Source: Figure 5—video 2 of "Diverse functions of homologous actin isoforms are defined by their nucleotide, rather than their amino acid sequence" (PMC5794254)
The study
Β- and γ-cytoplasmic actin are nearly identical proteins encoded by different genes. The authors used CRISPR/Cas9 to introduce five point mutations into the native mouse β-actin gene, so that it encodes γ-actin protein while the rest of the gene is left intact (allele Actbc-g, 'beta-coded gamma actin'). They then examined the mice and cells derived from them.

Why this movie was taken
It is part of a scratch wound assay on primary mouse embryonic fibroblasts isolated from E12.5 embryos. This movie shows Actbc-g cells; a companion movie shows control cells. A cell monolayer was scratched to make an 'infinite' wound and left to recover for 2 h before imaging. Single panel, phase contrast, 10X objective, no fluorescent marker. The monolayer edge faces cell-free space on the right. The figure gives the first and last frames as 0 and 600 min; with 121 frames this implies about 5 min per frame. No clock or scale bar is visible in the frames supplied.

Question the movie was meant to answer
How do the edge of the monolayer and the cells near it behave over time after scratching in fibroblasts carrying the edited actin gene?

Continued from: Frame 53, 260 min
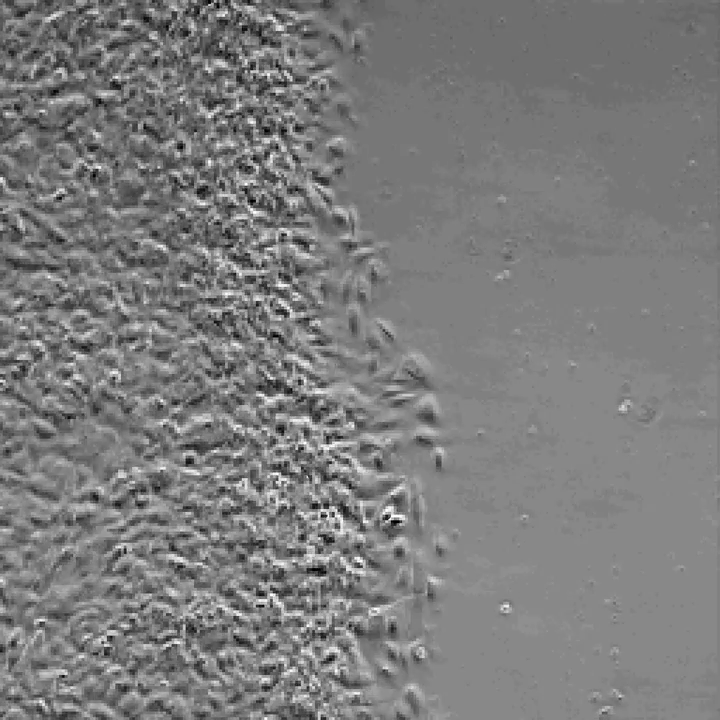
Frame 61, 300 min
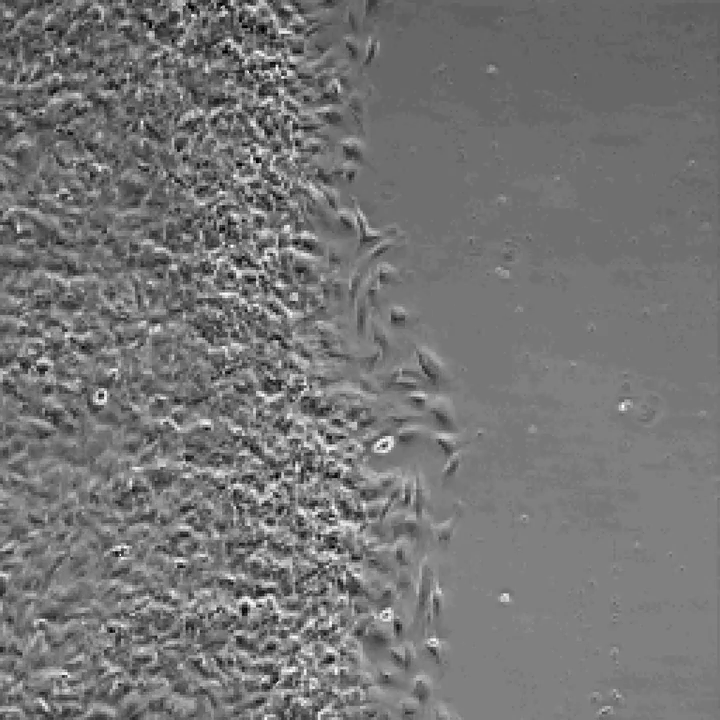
The lower of the two dividing cells near the edge has probably finished re-spreading. Its refractile pair narrows to one elongated profile by 280 min, thins to a streak by 285 and is gone by 295. Flattening in place strengthens the division reading, although the two daughters cannot be separated from their neighbours. Just above it, an elongated cell becomes strongly rounded between 285 and 295, and a cell deep in the sheet thickens at 280–285 and is round by 295. Both are still round at 300, so mitotic entry is plausible, but neither has split.

The edge cells gain modest ground at the shoulder and upper margin, where one stretches branched processes into the gap. Behind them, cells lie long and thin with smooth spaces between, so the outer zone is loosening as leaders pull ahead. The crowded band still lags. Its lower clusters of rounded profiles largely fade by 280, which fits transient loss of grip better than widespread death.

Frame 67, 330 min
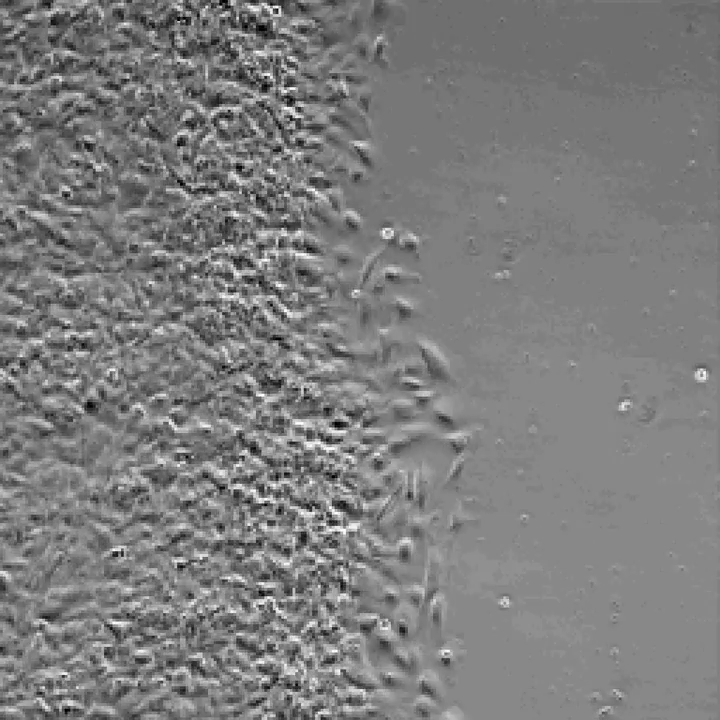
Both cells that were round at 300 min have probably divided, supporting the earlier reading of mitotic entry. The one near the shoulder starts to split at 310 min, is a slender touching pair by 315, loses its bright rims from 320 and blends in with its neighbours by 330. The deep one elongates from 305, resolves into two bodies by 315 and is flat and dark by 330. Furrowing and rapid re-spreading again suggest that the actomyosin ring and new adhesions work in these cells, though abscission cannot be seen.

On the upper margin, the branched edge cell draws in its processes, becoming narrow and refractile at 315 min and a small round body from 325 to 330. Mitotic entry and loss of adhesion both round cells through actomyosin contraction and can both leave retraction fibres (PMC10165398), so shape alone does not yet separate them. The thin curved strand below it was present before the cell rounded and is probably the trailing part of a neighbouring flat leader, which stays farther out.

Elsewhere, leading cells gain only modest ground at the shoulder and upper margin, and the crowded band still lags.

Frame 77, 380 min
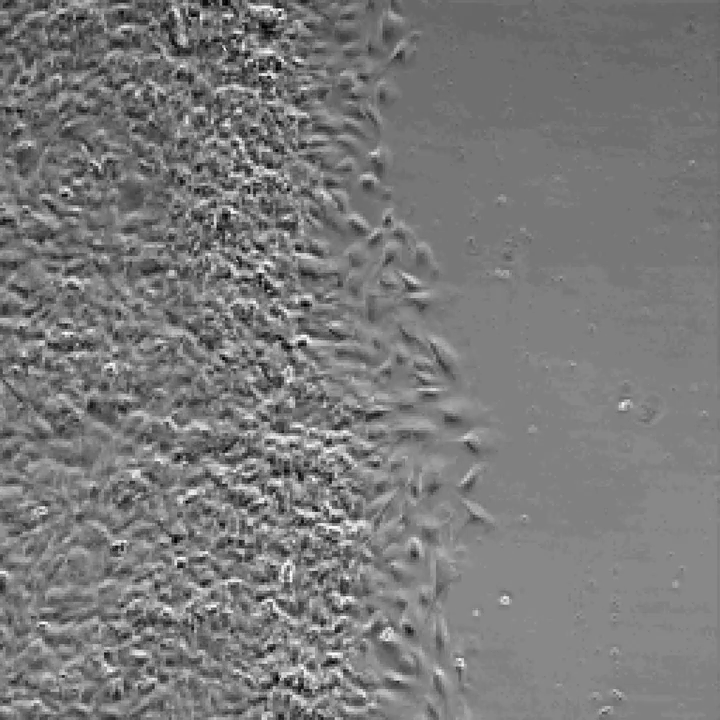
The rounded cell on the upper margin has probably divided. It stays round to 345 min, is two-lobed at 350 and two stacked bodies by 355, and from 365 to 380 these become two flat cells that move apart, one with a short process. About 20 min of compact rounding, splitting in place and re-spreading as two cells fit mitosis far better than a simple loss of grip. Disassembly of integrin adhesions at mitotic entry (PMC9106588) would explain why it first drew in its branches.

The leading cells keep gaining modest ground. At the top, an elongated cell pushes farther into the gap. Below the shoulder, a spindle-shaped cell points into open space by 355 min and stays out, as expected when one front wins and the rear narrows behind it. The upper spread zone is widening because leaders advance faster than the crowded band.

In the lower spread zone, a refractile cell turns irregular but remains unspread, so division is unclear. Deep in the sheet, a cell rounded at 355–365 min is two stacked bodies at 370 and flat by 375, another probable division. Within the band, one cell rounds by about 370 and elongates by 380, possibly mitotic, with no split visible.

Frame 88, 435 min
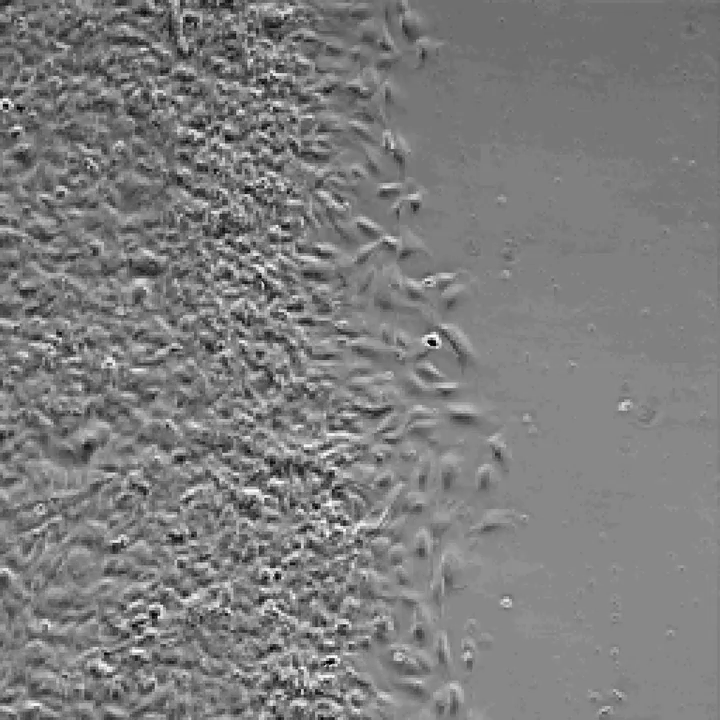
The leading cells keep carrying the margin outward by a modest amount, and the outer crowded band is starting to follow. Along the upper margin and shoulder, flat cells reach farther into the gap. At the band's lower border a long follower stretches obliquely into the spread zone. The upper band also looks less tightly stacked, though softer contrast may add to this.

Division probably continues across the sheet. The elongated band cell of 380 min is two stacked bodies at 385 and flattens from 390. Farther into the band, a cell rounded at about 425 is two adjacent bodies by 435. Deep in the upper sheet, another rounds by 415, pairs at 425 and still shows two darker, flatter bodies side by side at 435. Deep in the lower sheet, a large cell is round from about 415 to 425, elongates at 430 and is two bodies at 435. Near the shoulder, a cell becomes strongly rounded between 425 and 435, perhaps entering mitosis.

The refractile cell in the lower spread zone stays compact while shifting along the edge, making mitosis unlikely; poor attachment fits better.

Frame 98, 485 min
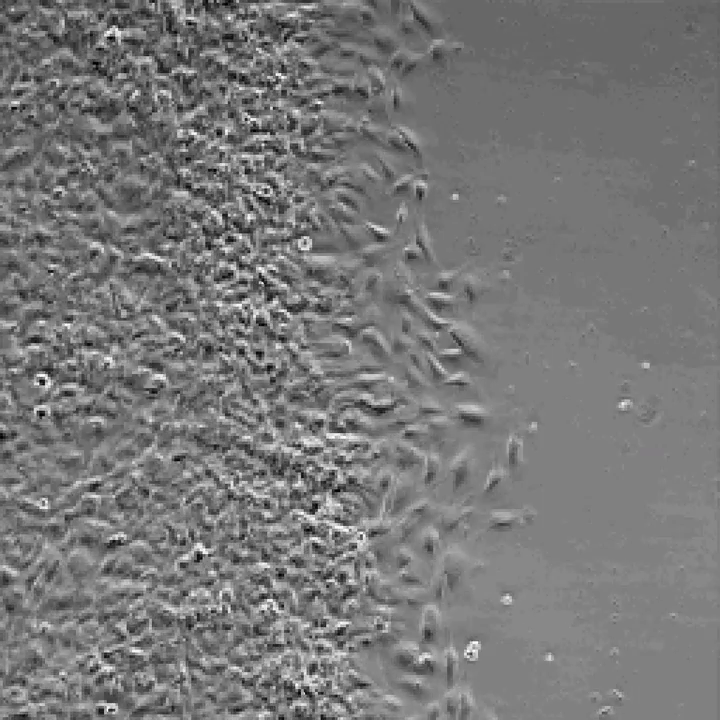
Cells near the edge keep dividing while the leaders crawl outward. The shoulder cell that was round at 435 min begins to elongate by 445, is two touching bodies at 450 and has lost its bright rims by 460. That supports the earlier reading of mitotic entry, followed by furrowing and quick re-spreading. At the lower margin, a cell trailing a long, thin tail contracts from 460 min, is round by 470 and two-lobed by 480, still paired at 485. Mitosis is likely, although retraction followed by blebbing could look similar. Another cell, at the inner border of the upper spread zone, is round from about 455 to 485 without splitting.

Leading cells gain modest ground along the upper margin and below the shoulder, and the spread zone behind them holds more separate, elongated cells. The band's oblique follower advances little.

Deep in the sheet, broad, smooth, raised-looking areas are most distinct at 445–450 min and fade by 470. Cells there may have buckled or lifted and then settled, but loose material passing over the layer is also possible.

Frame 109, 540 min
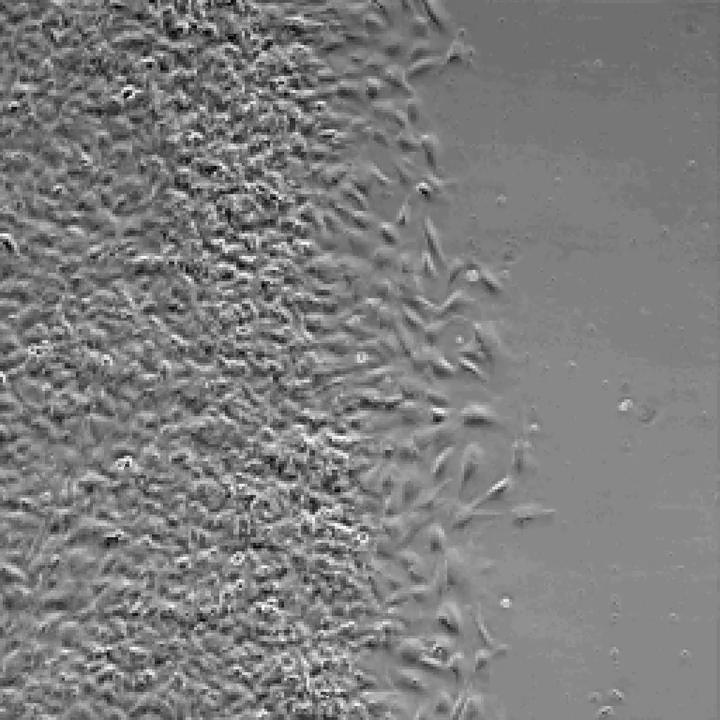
The lower-margin cell paired at 485 min has very probably completed division. Its two bodies separate by 495 and flatten by 505–510 into two elongated cells that diverge along the margin and can be told apart to about 525. Two spreading daughters make retraction with blebbing unlikely. The round cell at the inner border of the upper spread zone becomes oval by 495, darkens by 520 and blends in by 530; it has re-spread, but no clear split shows that it divided. Deep in the sheet, a cell that was round from 480 to 500 splits at about 510 and leaves two dark bodies side by side by 520, another probable division.

Leading cells still gain modest ground. Below the shoulder, one crawls outward as a slender bipolar cell trailing a long, thin strand, and its neighbour stretches into a spindle. Their fronts are probably advancing faster than rear adhesions release. Followers at the band's outer border lengthen toward the gap, but the band still lags, and its softer texture may partly reflect contrast.

Two outer-zone cells turn compact and refractile by 540, perhaps contracting or rounding for mitosis.

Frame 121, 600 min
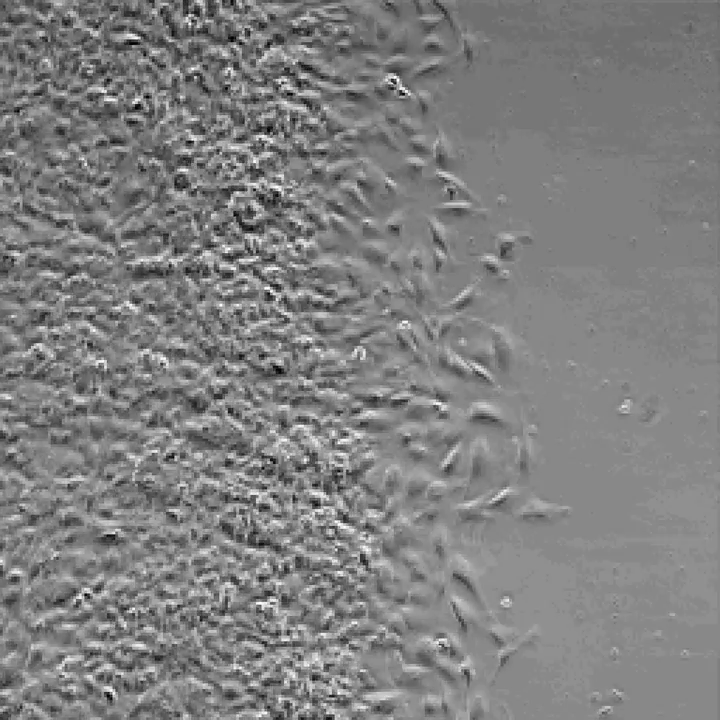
The leaders keep crawling outward to the end, and the outer zone loosens further. At the upper shoulder, two cells separate from their neighbours and advance, one with a branched process. Below it, the slender bipolar cell moves modestly forward and broadens as its trailing strand becomes indistinct, probably because rear adhesions have let go. A lower-margin cell also extends a forked front.

Of the two refractile cells at 540 min, the lower has probably divided: it is round from 560 to 575, elongates by 585 and is two flat, dark bodies by 595–600. The upper gives way at 545–550 to two bodies joined by a thin bridge, separate by 555. Division is possible, but overlapping cells pulling apart would look similar, since it was compact only briefly. In the upper spread zone, a narrow cell at 580 is round by 585–590, splits by 595 and is still a refractile pair at 600, so its daughters have not re-spread.

The crowded band still lags. These cells can therefore protrude, crawl and probably divide with the edited gene; whether they do so at normal speed is a question for comparison with control cultures.

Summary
Scratching frees the edge fibroblasts from neighbours that restrain protrusion. They probably extend actin-driven fronts, grip the substrate and pull their bodies forward with myosin II. At 0 min the sheet is a dense, continuous front with only short protrusions. Flat fronts line nearly the whole margin by 30 min, and cell bodies clearly follow by 70–95 min. The mean front then moves steadily, by about 5–6% of the field width in every 150 min and about 23% in all. Motion spreads back into the sheet: cells 7–14% of a field width behind the front move at less than a third of the outermost cells' speed in the first 150 min, but at about three-quarters of it in the last 150. By 330 min a looser zone of elongated cells has formed, and by 600 min it is wide, with some spindle-shaped or branched leaders nearly separate. Individual cells pause, retract and round up. Many cells, at the edge and deep in the sheet, round, split and flatten, notably at 100–140, 235–260, 300–330, 325–380, 435–460 and 470–510 min, consistent with mitosis and cytokinesis. Cells with the edited gene therefore retain the basic machinery for crawling and apparently for division.

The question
The movie answers the descriptive question clearly. The margin advances gradually over 600 min without filling the open field; leaders go first, followers lag, and the outer sheet loosens. The frames at 0, 70, 150, 330 and 600 min show this sequence. It answers only partly how individual cells behave, because packed cells cannot be tracked and divisions are inferred from shape. In the companion control movie, the front covers a similar distance, about 24% of the field width, and cells there also elongate, round and split. No gross migration defect is therefore evident, but this is one field per genotype, and the control sheet starts looser and with a slanted edge. Replicate cultures are needed for any statement about speed. Growth, spreading and crawling all contribute to edge advance. Protein levels and actin organisation are not visible here.

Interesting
1. Some leaders lie along the margin before or between outward extensions (150 and 330 min), and curved cells span gaps at 600. Edge tension may align them, or crowding may steer them. Curved edge cells also occur in the control, so this is unlikely to be special to the edited gene. The alignment is clear, the cause a guess. Staining F-actin and phospho-myosin, then laser-cutting the edge, would test tension.

2. Probable divisions are easiest to see in the loosened zone, but similar ones occur deep in the dense sheet (145–190, 285–330 and 480–520 min). Extra space may release contact inhibition of proliferation, yet crowding clearly does not stop division, and visibility differs between zones. Confidence in a link to space is low. EdU and phospho-histone H3 counts by distance from the edge, with and without a scratch, would test it.

3. Edge cells round for two different reasons. One on the upper margin draws in its branches, rounds and splits into two flat cells (315–380 min), as in mitosis. Another rounds, draws back and re-spreads over about an hour with no visible split (155–225 min), so contraction may temporarily have exceeded adhesion. I am moderately confident that such loss of grip is reversible; a link to the edited gene is untested. Paxillin and chromatin imaging, with a count of both kinds in control cells, would help.

